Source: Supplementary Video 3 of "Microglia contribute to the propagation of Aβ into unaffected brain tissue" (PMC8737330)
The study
The authors study microglia and amyloid beta in mouse brain, using neuron grafts, mice with altered microglia and live imaging. One tool is mice lacking IRF8, whose microglia are compared with those of Irf8+/+ and Irf8+/− mice.

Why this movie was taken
It shows microglia in an Irf8+/− mouse, one of the comparison genotypes for Irf8−/−, around a small laser injury. The somatosensory cortex of a living, anaesthetised mouse (12–14 weeks old) is imaged by two-photon microscopy through a cranial window. Green is GFP, made in microglia from the Cx3cr1 gene. The injury was made about 50 µm below the brain surface with a focused laser pulse (30 s); the white asterisk presumably marks it, as asterisks do in a figure of the paper. Single panel. The methods give one image every 5 min for 35 min, which fits the 8 frames; no clock is printed. Recording depth was 30–70 µm. Scale bar 15 µm.

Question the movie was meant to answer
What, if anything, do the cell bodies and processes of Irf8+/− microglia do after a local laser injury, and does it depend on distance from the injury?

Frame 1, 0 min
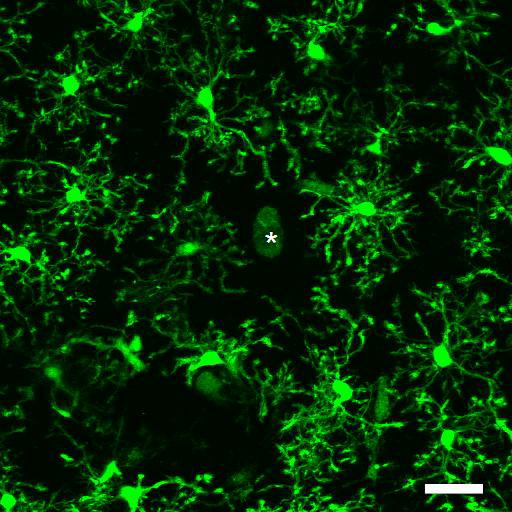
Microglia, the resident immune cells of the brain, tile this patch of cortex, each soma anchoring a branched arbor that covers its own territory with limited overlap. In healthy cortex, as known from other work, the somata stay nearly still while the processes continually extend and retract, sampling neurons, synapses and vessels. Damaged cells leak ATP, which microglia sense largely through the P2Y12 receptor, and nearby processes then extend toward the source within minutes. The laser lesion tests that sensing and motility here with one copy of Irf8, a transcription factor that shapes microglial identity.

At this first time point the microglia are still highly ramified. Cx3cr1-driven GFP fills compact somata and fine branches on all sides, and the cell just beside the lesion remains close to radially symmetric. No processes have reached the injury: a zone nearly free of GFP surrounds the dim oval at the asterisk, which is probably autofluorescent damaged tissue. Several neighbours already have branches ending at the edge of this zone, some with thickened tips. These could be early responders or ordinary surveying endings; without a pre-injury frame, this image cannot separate them. Farther cells show no obvious bias toward the lesion.

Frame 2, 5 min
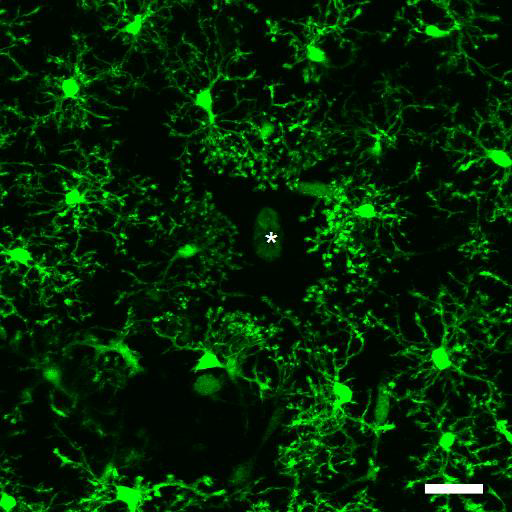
The microglia around the lesion have detected the injury and are redirecting their processes toward it, while their somata stay in place. The best-filled nearby cell, about 25 µm away, has lost its radial symmetry: bulb-tipped processes crowd its lesion-facing side, and its opposite arbor covers about half the area it did. Across the lesion, a dimmer cell about 21 µm away spreads a veil of fine tips whose edge lies closest to the core. Dense fans ending in swollen tips come from the cell below, about 36 µm away, and from above, where one soma lies about 38 µm away and another, at about 27 µm, is just coming into focus. Together these tips form a broken ring, but the front has barely advanced and the core is still free of GFP, so the first five minutes went mainly into reorienting and sprouting.

Leaked ATP acting on P2Y12 would explain this; in other work ATP produces such bulbous tips through that receptor (PMC7769883). Local actin assembly probably builds them, though the movie tests neither. Microglia beyond about 50 µm keep their ordinary arbors, consistent with a signal that weakens with distance.

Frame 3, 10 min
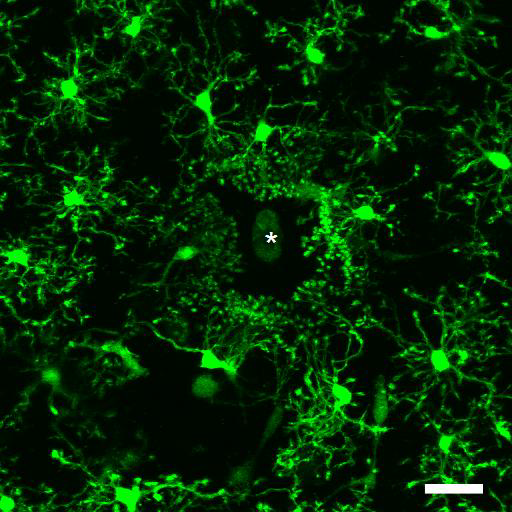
The lesion-facing microglia are converging on the injury as a group, and their separate fans of tips are merging into a nearly continuous ring around it. The front below the lesion has moved in fastest, by roughly 5 µm, and the front above by about 2-3 µm, while the sides gain 1 µm or less and the core is still free of GFP. The lower front started farthest out, at about 21 µm from the core's centre against 8-11 µm elsewhere, so the ring is becoming more even. The cell about 25 µm away has gathered its bulbous tips into a dense band joined to the soma by thin stalks, and its rear arbor has thinned to about a third of its starting coverage. Membrane and cytoplasm are thus probably being shifted from the rear to the front. The two responding cells below now send bundles of straighter processes toward the lesion, as expected if they follow a shared gradient.

Somata stay put. The one about 27 µm above the lesion brightens, probably because it has come fully into focus, and much of the upper fan lies directly in front of it. Beyond about 50 µm, most arbors remain unpolarised.

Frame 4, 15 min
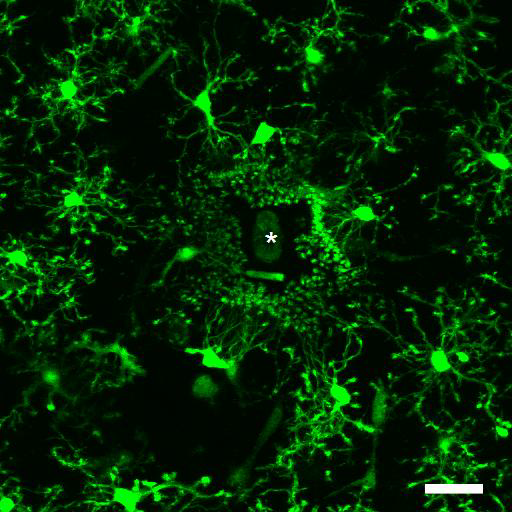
The responding microglia keep closing the ring by lengthening lesion-facing processes and withdrawing others. The front below the lesion again gains most, roughly 3-4 µm, and the other sides about 1 µm or less, while bulbous tips now fill much of the gap between the side and lower fans. The cell below the lesion has lost most of its long sideways branch, leaving a short stub, while its straight stalks toward the injury persist. A focus shift could contribute, but its soma stayed sharp, so true retraction is likely. This fits reuse of membrane and cytoskeleton from the rest of the arbor. The same soma has edged about 1 µm toward the lesion relative to its surroundings, perhaps pulled or reshaped as its arbor polarises; other responding somata hold their positions. The core stays free of tips. Microglia beyond about 50 µm mostly remain unpolarised, although one at about 51 µm has thinned on its far side.

Two smooth, unbranched rods appear, one about 10 µm long beside the lesion and a dimmer one about 15 µm long far from it. They are probably GFP-expressing blood leukocytes squeezed in capillaries, since monocytes also express Cx3cr1. Vessels are unlabelled, and the distant rod argues against a lesion-specific event.

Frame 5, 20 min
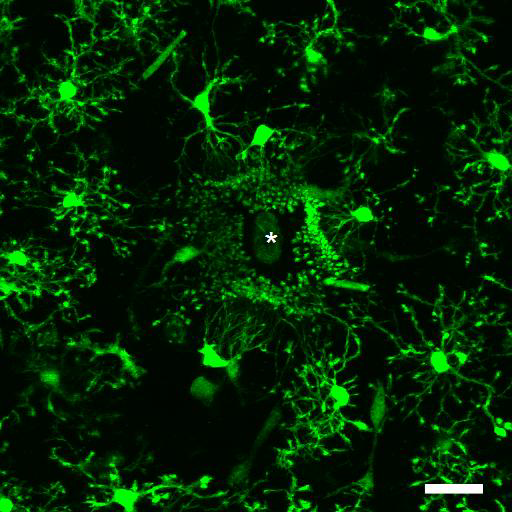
The responding microglia are still closing on the lesion, but unevenly. Tips below it have moved in by roughly 2-3 µm and those above by about 1-2 µm, reaching the top edge of the dim oval, while the sides gain about 1 µm or less. The oval itself remains free of tips. The cell below the lesion has now lost even the stub of its sideways branch while keeping its stalks toward the injury, which strengthens the case for true retraction. Its soma has crept another 0.5 µm or so toward the lesion. Its neighbour's straight stalks look sparser, from withdrawal or a slight focus shift. The other somata hold their positions, and microglia beyond about 50 µm keep broad arbors.

The rod beside the lesion is now about 20 µm away, past the side of the ring, with much the same shape; the distant one has shifted about 4 µm along its own axis. If these are the same cells, such displacement among stationary microglia fits leukocytes moving inside capillaries, and the nearer one was passing by rather than being retained at the injury.

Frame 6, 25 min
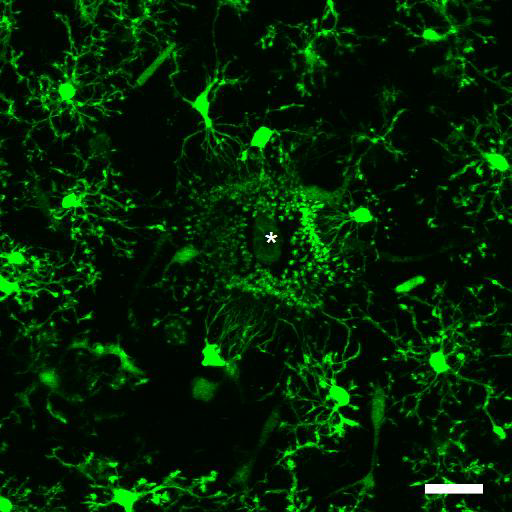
The ring of microglial tips keeps contracting, and its lagging lower half is catching up. Tips below advance about 2-3 µm, and those at the lower corner on the side of the cell 25 µm away about 4 µm. The dense band from that cell shifts only about 1 µm, with its foremost tips hardly moving, and it has loosened into separate bulbs. Tips on the opposite side gain about 1 µm, and those above reach the oval's top margin. The rest of the oval stays free of tips. With the stalks still anchored to the somata, this probably reflects continued process extension, with bulbs spreading as they explore the remaining gap. An ATP gradient could still guide them.

The cell below keeps its bundle of stalks. Most microglia beyond about 50 µm rearrange branches without an obvious bias toward the injury, but the one at about 51 µm now bears longer, straighter processes on its lesion-facing side.

The nearer rod, if the same cell, is about 16 µm farther along, shorter and reoriented. The distant one has slid back about 3 µm the way it came. Such a reversal argues against a cell carried by flow and fits a leukocyte crawling or lodged in a capillary; patrolling monocytes elsewhere crawl both with and against flow (PMC5742122).

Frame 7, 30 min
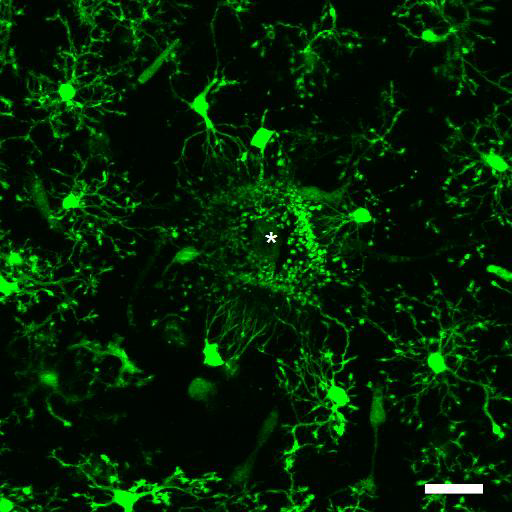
The microglial tips are now closing around the damaged core itself. Bulbs crowd the upper oval and its sides, and the lower front has advanced about 2 µm. The band from the cell 25 µm away has shifted inward by about 1 µm, leaving only a narrow gap between it and the core. The oval's outline is partly lost, mainly because tips now fill the dark margin that set it off and lie over its upper part; the core's own dim signal has hardly changed over this interval. In other laser injuries, such convergence is thought to wall off damaged tissue; this movie shows the enclosure, not its barrier function.

The soma below the lesion edges about 0.5 µm closer, while the other responding somata hold position, so process movement accounts for the closure. The cell about 45 µm away keeps its long branch to the ring and shows more fine, straight processes on its lesion-facing side, suggesting partial recruitment near the edge of the response. Most microglia beyond about 50 µm remain unpolarised, though the one at about 51 µm keeps its long lesion-facing processes.

The faster rod, if the same cell, is another 24 µm or so from its last position. The distant one has moved forward again by only 1-2 µm, so it shuttles within a short stretch rather than travelling, as a crawling or lodged leukocyte might.

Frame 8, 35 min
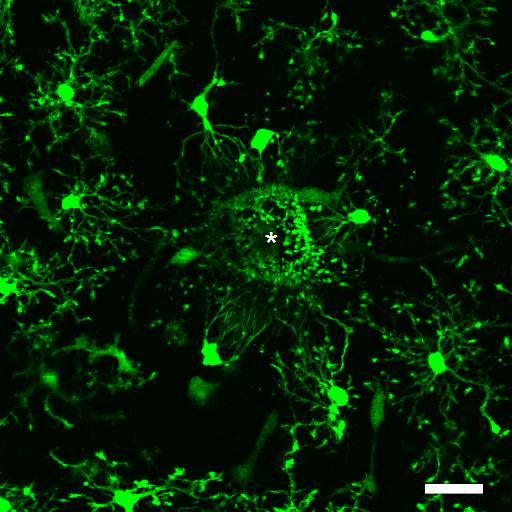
The microglia are compacting their tips into a tight shell around the injury. The ring's scattered outer margin has drawn in and its lower edge has tightened, while the band from the cell 25 µm away has shifted inward by about 1 µm or less along its upper part. The core's centre is still sparsely occupied, so enclosure is advanced but incomplete.

Rear withdrawal continues: the two cells above the lesion have lost or shortened branches pointing away from it while keeping their lesion-facing stalks, again consistent with reuse of arbor material. A focus change could exaggerate this. Responding somata are nearly still, although the one below the lesion now sits about 3 µm nearer the core than at the start.

The cell about 45 µm away keeps its branch to the ring. Those beyond about 50 µm remain broadly ramified, except that the one at about 51 µm still reaches toward the lesion. Over 35 min, Irf8+/− microglia thus show a rapid, distance-dependent process response with little or no soma movement. The effect of losing both copies needs the Irf8−/− comparison.

The faster rod is gone, having left the field or plane; the distant one barely moved.

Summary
Microglia patrol the brain with motile processes while their somata stay in place, and they sense damage largely through ATP and P2Y12 (known from other work, not tested here). At 0 min the Irf8+/− microglia were highly ramified and the injury was surrounded by a GFP-poor zone. By 5 min nearby cells had redirected their processes, and their swollen tips formed a broken ring. By 10 min the fans from several cells had merged into a nearly continuous ring. The ring closed unevenly: the lower front started farthest out and gained roughly 2–5 µm per interval from 5 to 30 min, while the sides mostly gained about 1 µm or less. Straight stalks linked the tips to the somata. Branches pointing away from the injury were lost, probably because their material was reused. By 30–35 min tips crowded around and over the damaged core as a compact shell, with the centre still sparsely occupied; coverage by GFP within 15 µm of the core's centre, outside the core, rose from about 8% to 47%. Once shared field drift of about 2 µm is removed, most responding somata stayed within about 1.5 µm of their starting places. The one below the lesion shifted about 3 µm toward it. Known walling-off functions were not tested.

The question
The movie answers the first part clearly: processes converge on the injury while cell bodies barely move. Comparing 0 and 10 min shows the reorientation, and 20–35 min the closure. In other laser lesions, process extension in the first hour likewise precedes soma migration (PMC13476746). Distance dependence is answered partly. Most cells with somata about 20–40 µm away polarised strongly, one at about 45 µm did so partially, and most farther ones kept broad arbors. The limit is not sharp: one cell at about 51 µm thinned on its far side from 15 min and kept longer lesion-facing processes at 25–35 min. This is one injury in one plane, without a pre-injury frame. In the paper's Irf8−/− movie, sparsely branched cells also send processes to the core, but the same measure rises only from about 6% to 20%. That could reflect smaller arbors or weaker sensing, since Irf8−/− microglia express less P2ry12 (PMC10461927); one movie per genotype cannot decide.

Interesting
Rear branches disappear as the front builds. In the cell about 25 µm away, rear coverage fell from about 61% to 19% by 10 min while lesion-facing coverage rose; the cells above and below the lesion follow (10–35 min). This could mean a limited supply of membrane and cytoskeleton. I am moderately confident, since focus shifts and a general decline in signal could exaggerate it. Volumetric imaging with a membrane label would measure total arbor conservation.

The soma below the lesion moves about 3 µm toward it, mostly after 10 min, as its sideways branches vanish, while a round body beside it stays put. It could be pulled by its anchored stalks, be reshaping, or be starting to migrate. Confidence in the shift is fairly high, in its cause low. Longer volumetric imaging would tell.

Distance may not be the only determinant. A cell about 35 µm away, above and to one side of the lesion, keeps branches without an evident fan, while the cell at about 45 µm sends stalks to the ring. Depth, neighbours or receptor levels could explain this. Confidence is low because the first soma leaves focus by 10 min. Three-dimensional imaging with an ATP sensor and P2Y12 staining would test it.

One GFP-positive rod passes the lesion (15–30 min), while another slides about 4 µm, returns about 3 µm and then hardly moves. They are probably leukocytes in capillaries, the second crawling locally or lodged. I am fairly confident of their motion, less so of their identity. A plasma dye, a Ccr2 reporter and faster imaging would test this.

